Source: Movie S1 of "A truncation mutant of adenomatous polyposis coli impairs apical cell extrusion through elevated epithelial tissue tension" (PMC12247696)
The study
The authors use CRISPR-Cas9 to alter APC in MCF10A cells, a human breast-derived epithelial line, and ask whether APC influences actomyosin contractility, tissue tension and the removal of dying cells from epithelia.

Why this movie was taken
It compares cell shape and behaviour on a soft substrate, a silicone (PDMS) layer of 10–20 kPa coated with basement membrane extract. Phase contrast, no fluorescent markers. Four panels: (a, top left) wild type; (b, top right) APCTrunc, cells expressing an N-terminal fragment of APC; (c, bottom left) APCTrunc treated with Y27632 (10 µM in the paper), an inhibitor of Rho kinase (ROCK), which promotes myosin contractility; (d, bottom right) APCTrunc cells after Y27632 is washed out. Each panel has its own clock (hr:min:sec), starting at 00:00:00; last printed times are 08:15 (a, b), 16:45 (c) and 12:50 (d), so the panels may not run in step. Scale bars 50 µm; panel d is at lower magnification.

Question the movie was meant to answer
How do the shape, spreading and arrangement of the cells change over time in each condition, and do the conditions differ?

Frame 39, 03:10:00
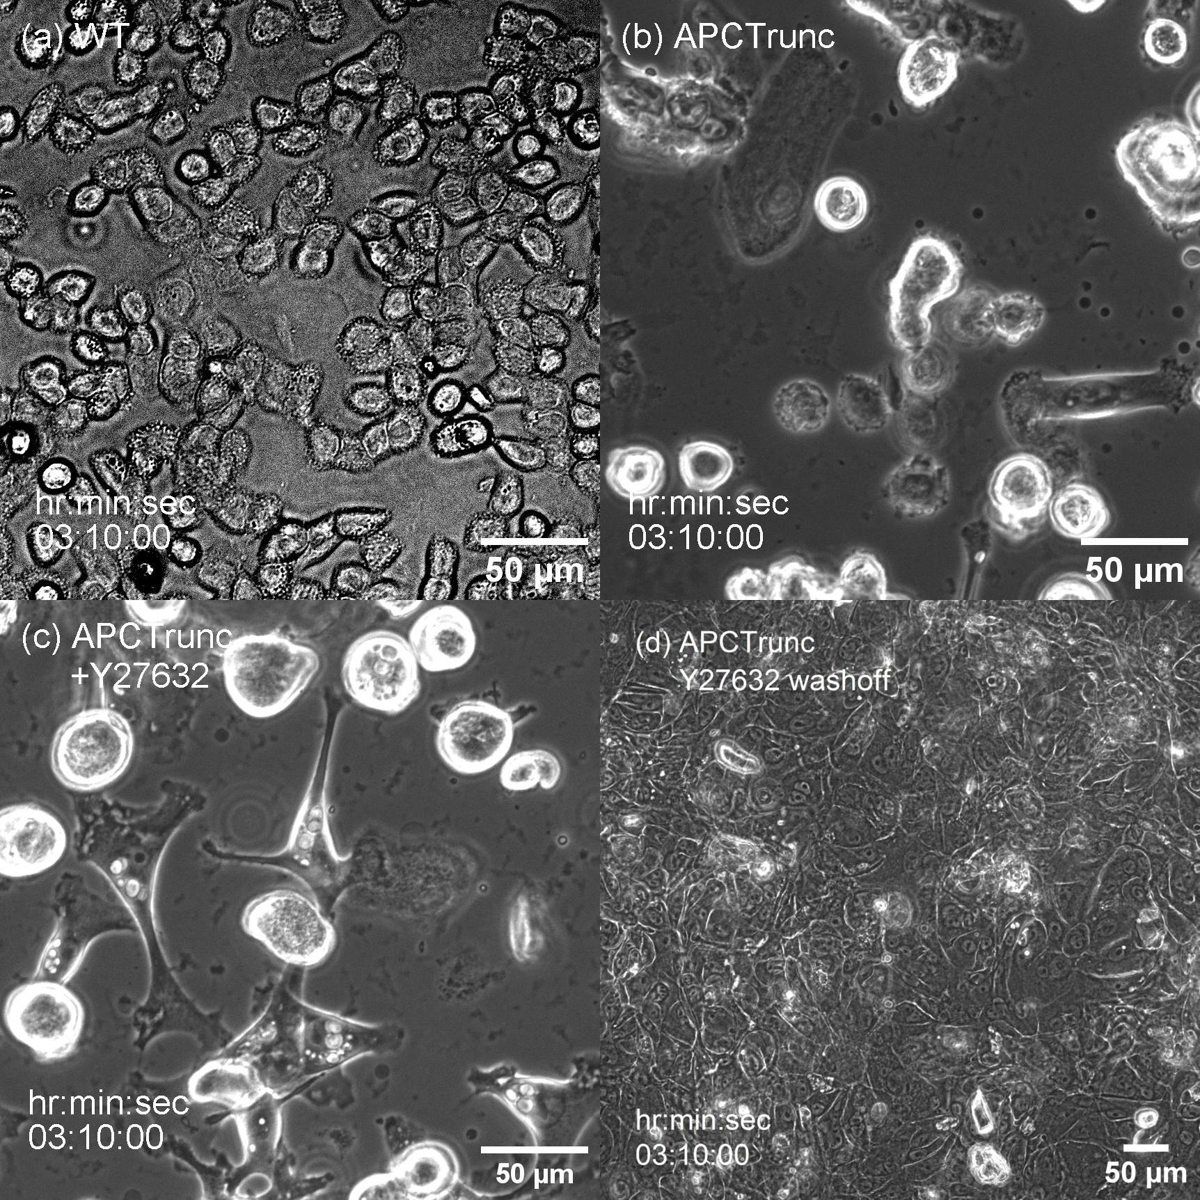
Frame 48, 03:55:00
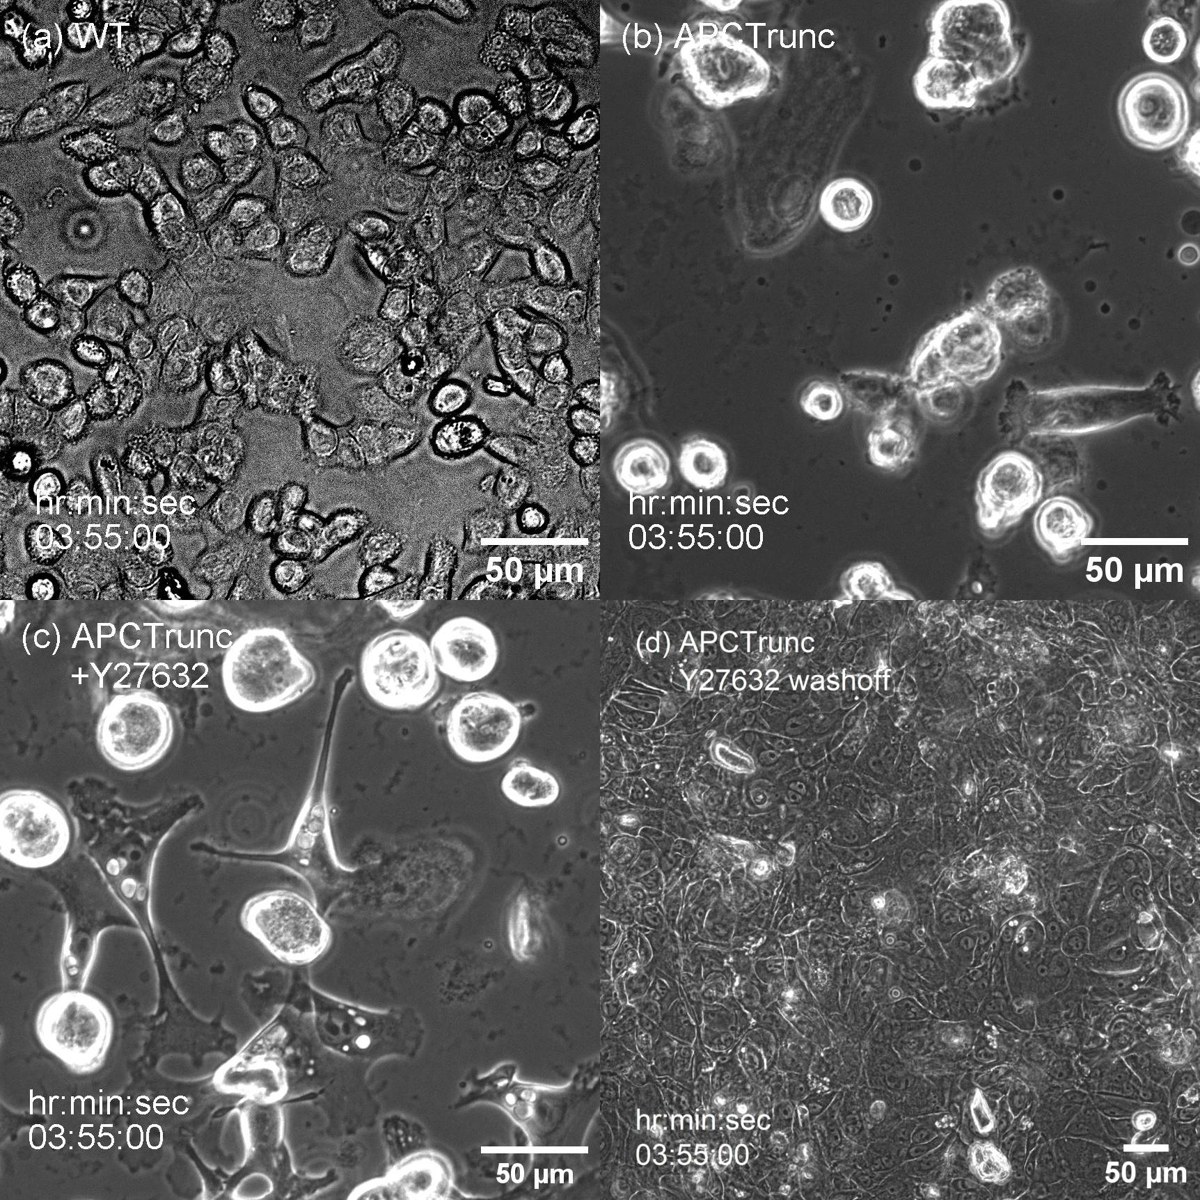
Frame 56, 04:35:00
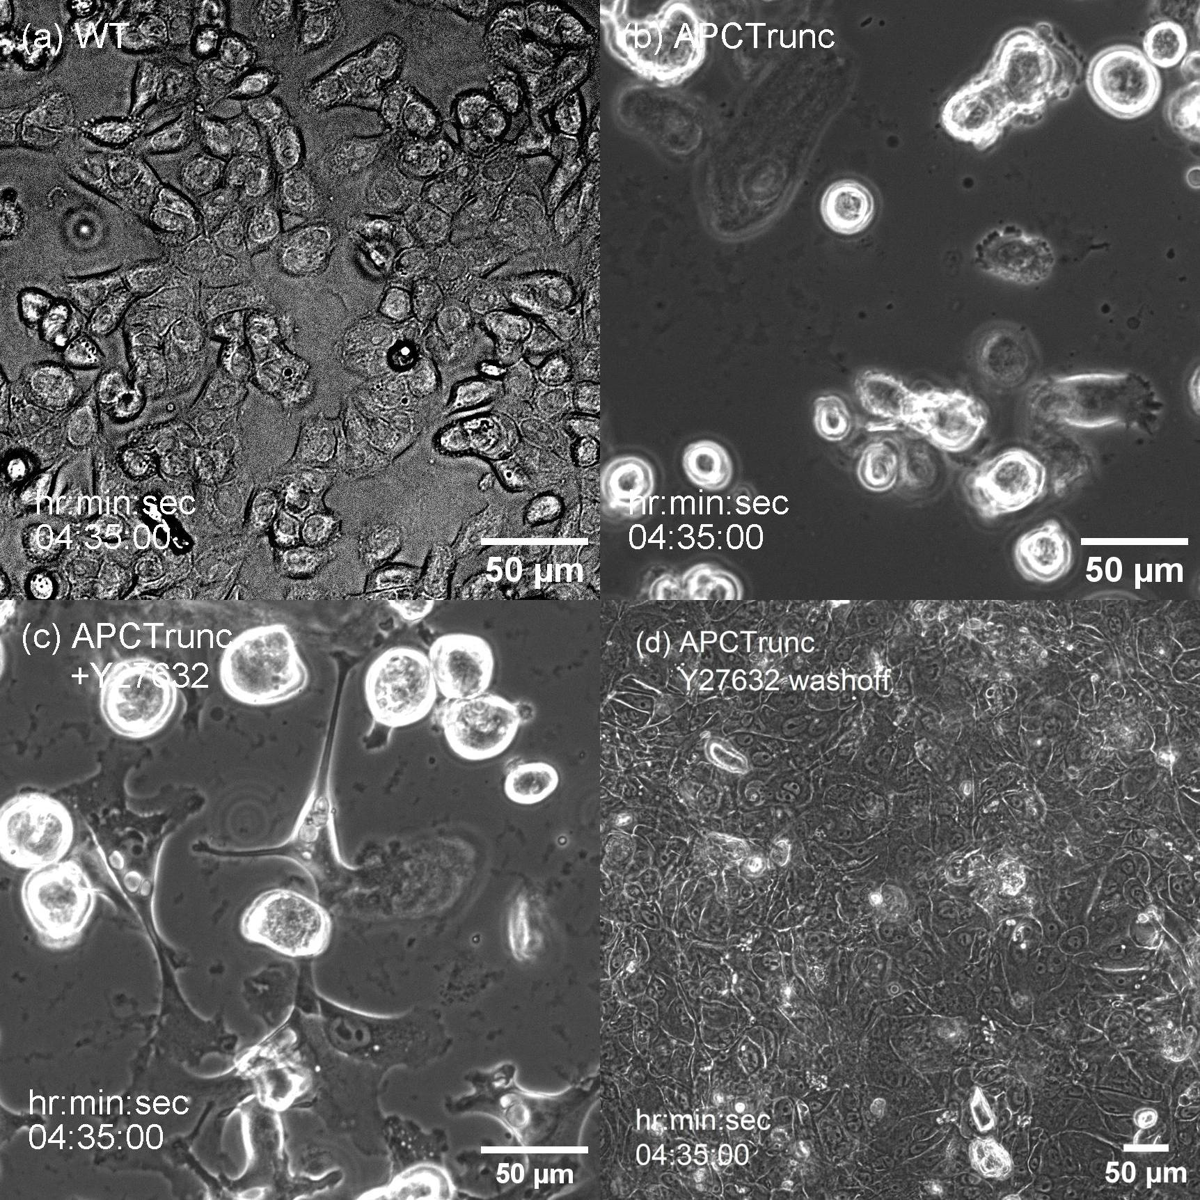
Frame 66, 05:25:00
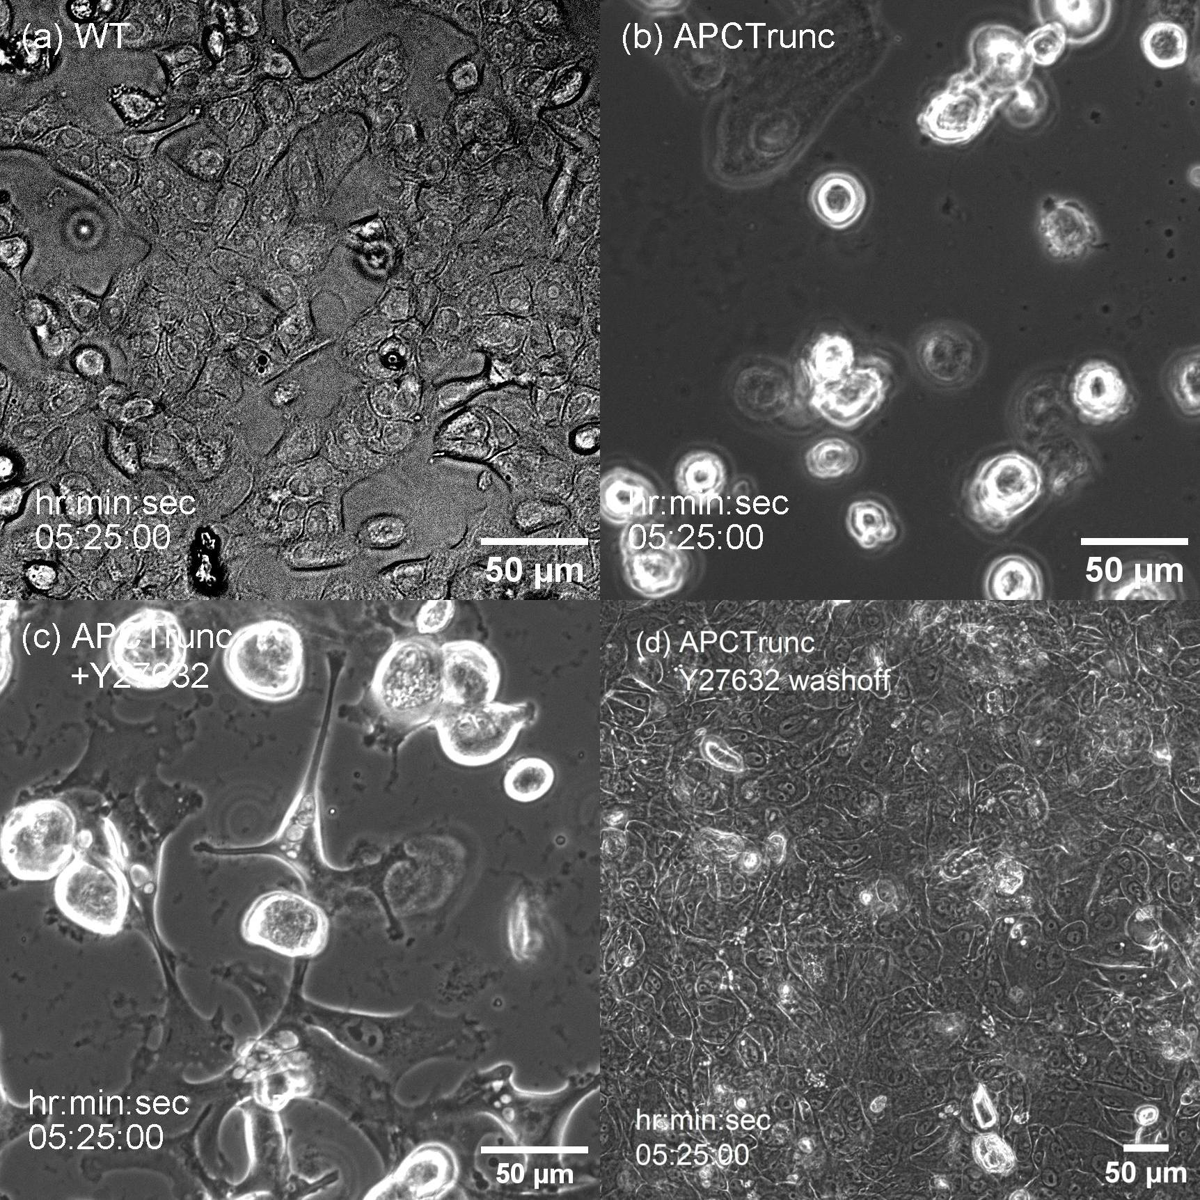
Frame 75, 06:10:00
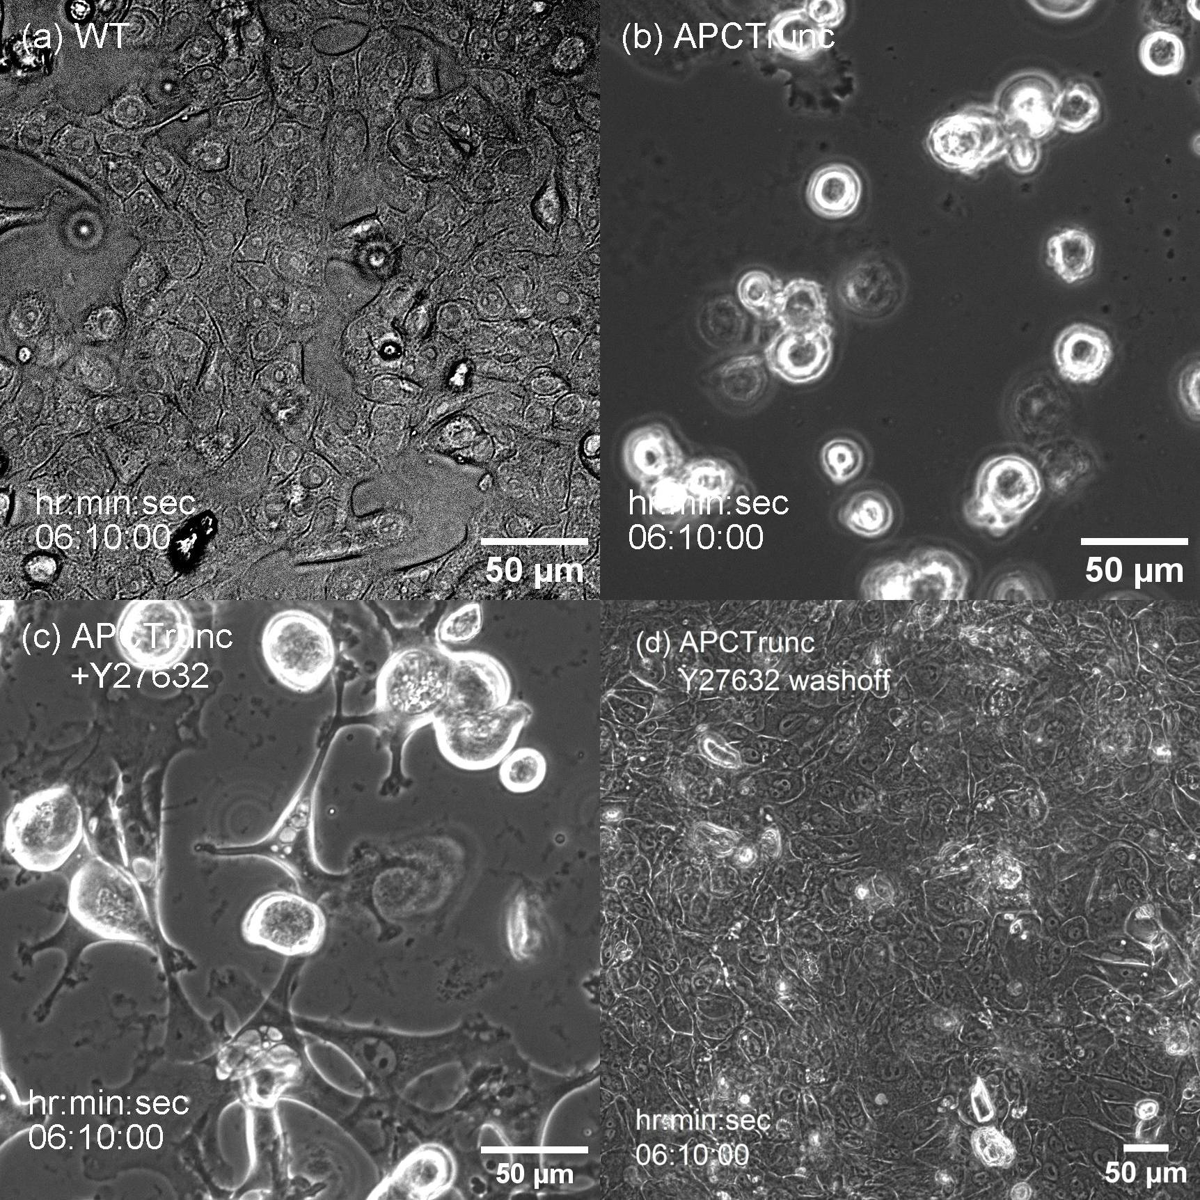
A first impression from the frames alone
Untreated APCTrunc cells fail to maintain spreading rather than to start it, and many retract within about two hours of one another. Seen: broad discs form by 00:25, lose their spread margins from about 02:45, and most are rounded by 06:10. The bar forms only around 02:50 and rounds by 05:00, so cells that spread at different times collapse in an overlapping window. Inference: tension may build as adhesions and contacts mature, each cell may have a limited spread lifetime, or a field-wide cue (medium, light, temperature) may act. The overlap leaves these open and differs from a plain adhesion defect.

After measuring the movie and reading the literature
APC-mutant cells spread first, then round up
In one filmed field, breast cells with a shortened APC protein flattened on a soft surface and then pulled in and rounded over about two hours, a sequence the source paper already reports; whether touching a neighbour is needed is left open.

Not tested first: this movie cannot show why the cells retract, nor prove absence of contact. It is one field per condition, without tension, adhesion, matrix or viability markers.

What is seen is clear. APCTrunc cells on soft silicone flatten within about half an hour, stay flat for about two hours, then pull in. Spread-cell area in panel b is about 0.34 until 02:15, 0.14 at 03:45 and 0.07 at 06:00. The same measure rises from 0.16 to 0.47 with the ROCK inhibitor, and wild-type cells close into a sheet. Twelve of twelve timed cells or groups retract, but they were chosen because they could be followed; a large flat cell and several dim discs do not. The two-ended bar spread from about 02:05 and rounded by 05:00, as first described.

The sequence is already in the source paper, which says the cells first spread and then round up and illustrates it in Fig. S1c with what looks like this group of cells. Rescue by ROCK or myosin inhibition is also there. Contractility outrunning adhesion is the best explanation, by inference, and RAS-expressing MCF10A islands behave in a related way.

The overlap in time says little about a shared signal. Eight early cells or groups retracted at 161 +/- 38 min after 148 +/- 32 min of spreading, so age and clock time cannot be separated. Of four late spreaders, three lasted only 25-50 min but the bar lasted 140 min.

The paper ties rounding to first contact. The chain was already touching at 00:25 yet contracted from about 01:55 and brightened at about 02:55, so contact is not promptly sufficient in that one group. Two of the twelve cells change before any contact is visible by eye. Against this, segmentation merges the left disc with its neighbour in most frames, and the bottom disc meets a dim disc before it is fully round. Whether contact is needed stays open.

Other measurements are mixed. Two of four background windows in b lose their texture more than panel c by 05:15 and two do not; the left score rebounds, which suggests focus change. One patch beside retracting cells stayed in place, so local peeling is not supported there. At least two cells seem to lyse, so poor health may contribute. No other opened movie repeats the assay. Replicate fields, staggered and sparse seeding, cadherin blockade, traction and labelled matrix would decide.

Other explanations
1. Contact trigger (the authors' statement). For: groups merge as they retract; the bottom disc meets a dim disc at about f40-44, before full rounding; segmentation with halos merged the left disc with its neighbour in most frames, so its gap is only a few pixels. Against: the chain was touching at f6 (00:25) but contracts from 01:55 and brightens at about 02:55; by eye 2 discs show a gap when they first change texture at about f37. Hidden filopodia are not excluded. As sole trigger 0.25; as contributor 0.5.
2. Fixed spread lifetime. Against: 3 of 4 late spreaders lasted 25-50 min; for: the fourth (bar, 140 min) matches the early 148 +/- 32 min. 0.1.
3. Field-wide change of substrate or medium. For: 3 of 4 late spreaders fail sooner; background template correlation in b falls to 0.20 (left) and -0.10 (right) by f64 versus 0.49 (all) and 0.60 (right) in c; by f82-100 it is near 0 in the b windows that could be measured versus 0.36-0.41 in c at f88-100. Against: 2 of 4 b windows (centre 0.60, leftA 0.51 at f64) had NOT faded more than c; the left template score rebounds from 0.20 to 0.45 (f48-57), which suggests focus change; one mottle patch beside retracting cells stayed in register within 1 px while its correlation fell 0.65 to 0.23 (f33-54), and left mottle is still visible at f60, after most spread area is lost. 0.2 as contributor.
4. Phototoxicity or poor health. For: at least 2 cells appear to lyse. Against: WT and Y27632 fields stay spread, but light dose is not documented and Y27632 aids survival. 0.15 as contributor.
5. Splice, drift or display artefact. Against: continuous frame differences, background in register. <0.05.

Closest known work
PMC12247696 (source; passages, Fig. 1 and Fig. S1 opened): same spread-then-round sequence, apparently the same field; ties it to first contact, no multi-cell timing.
PMC8514103 (Nyga 2021; passages opened): nearest independent result. HRAS in MCF10A on 12 kPa gels drives dewetting into a 3D aggregate, blocked by Y27632 or blebbistatin; differs in using confined confluent islands over tens of hours.
PMC10165398 (passages opened): partial adhesion loss triggers ROCK-dependent rounding in HeLa; differs in that Accutase or EDTA starts it.
PMC11908352 (search hit only, not opened).
Left as new: only the timing (8 early, 4 late) and the question whether 2 discs retract without contact.

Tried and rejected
Masked phase correlation of the background failed where cells crossed the window and was replaced by restricted template search, which itself lost the patch after f54. Automatic segmentation of the two discs merged them with neighbours or text in most frames; clean outlines exist for the left disc only at f31, 32, 34 and 36 (3506-3709 px), and for the bottom disc at f22-39 (3574-3940 px, rising, not falling, at f37-39) and f42 (4445 px), so it gives no area curve through retraction and isolation rests on the eye. A check returned nothing and was rerun as 36. My earlier statement that the left disc rounds inside its own segmented outline is withdrawn, as is the unqualified statement that the mottle fades faster in b than in c. Seven literature searches match titles and abstracts only.

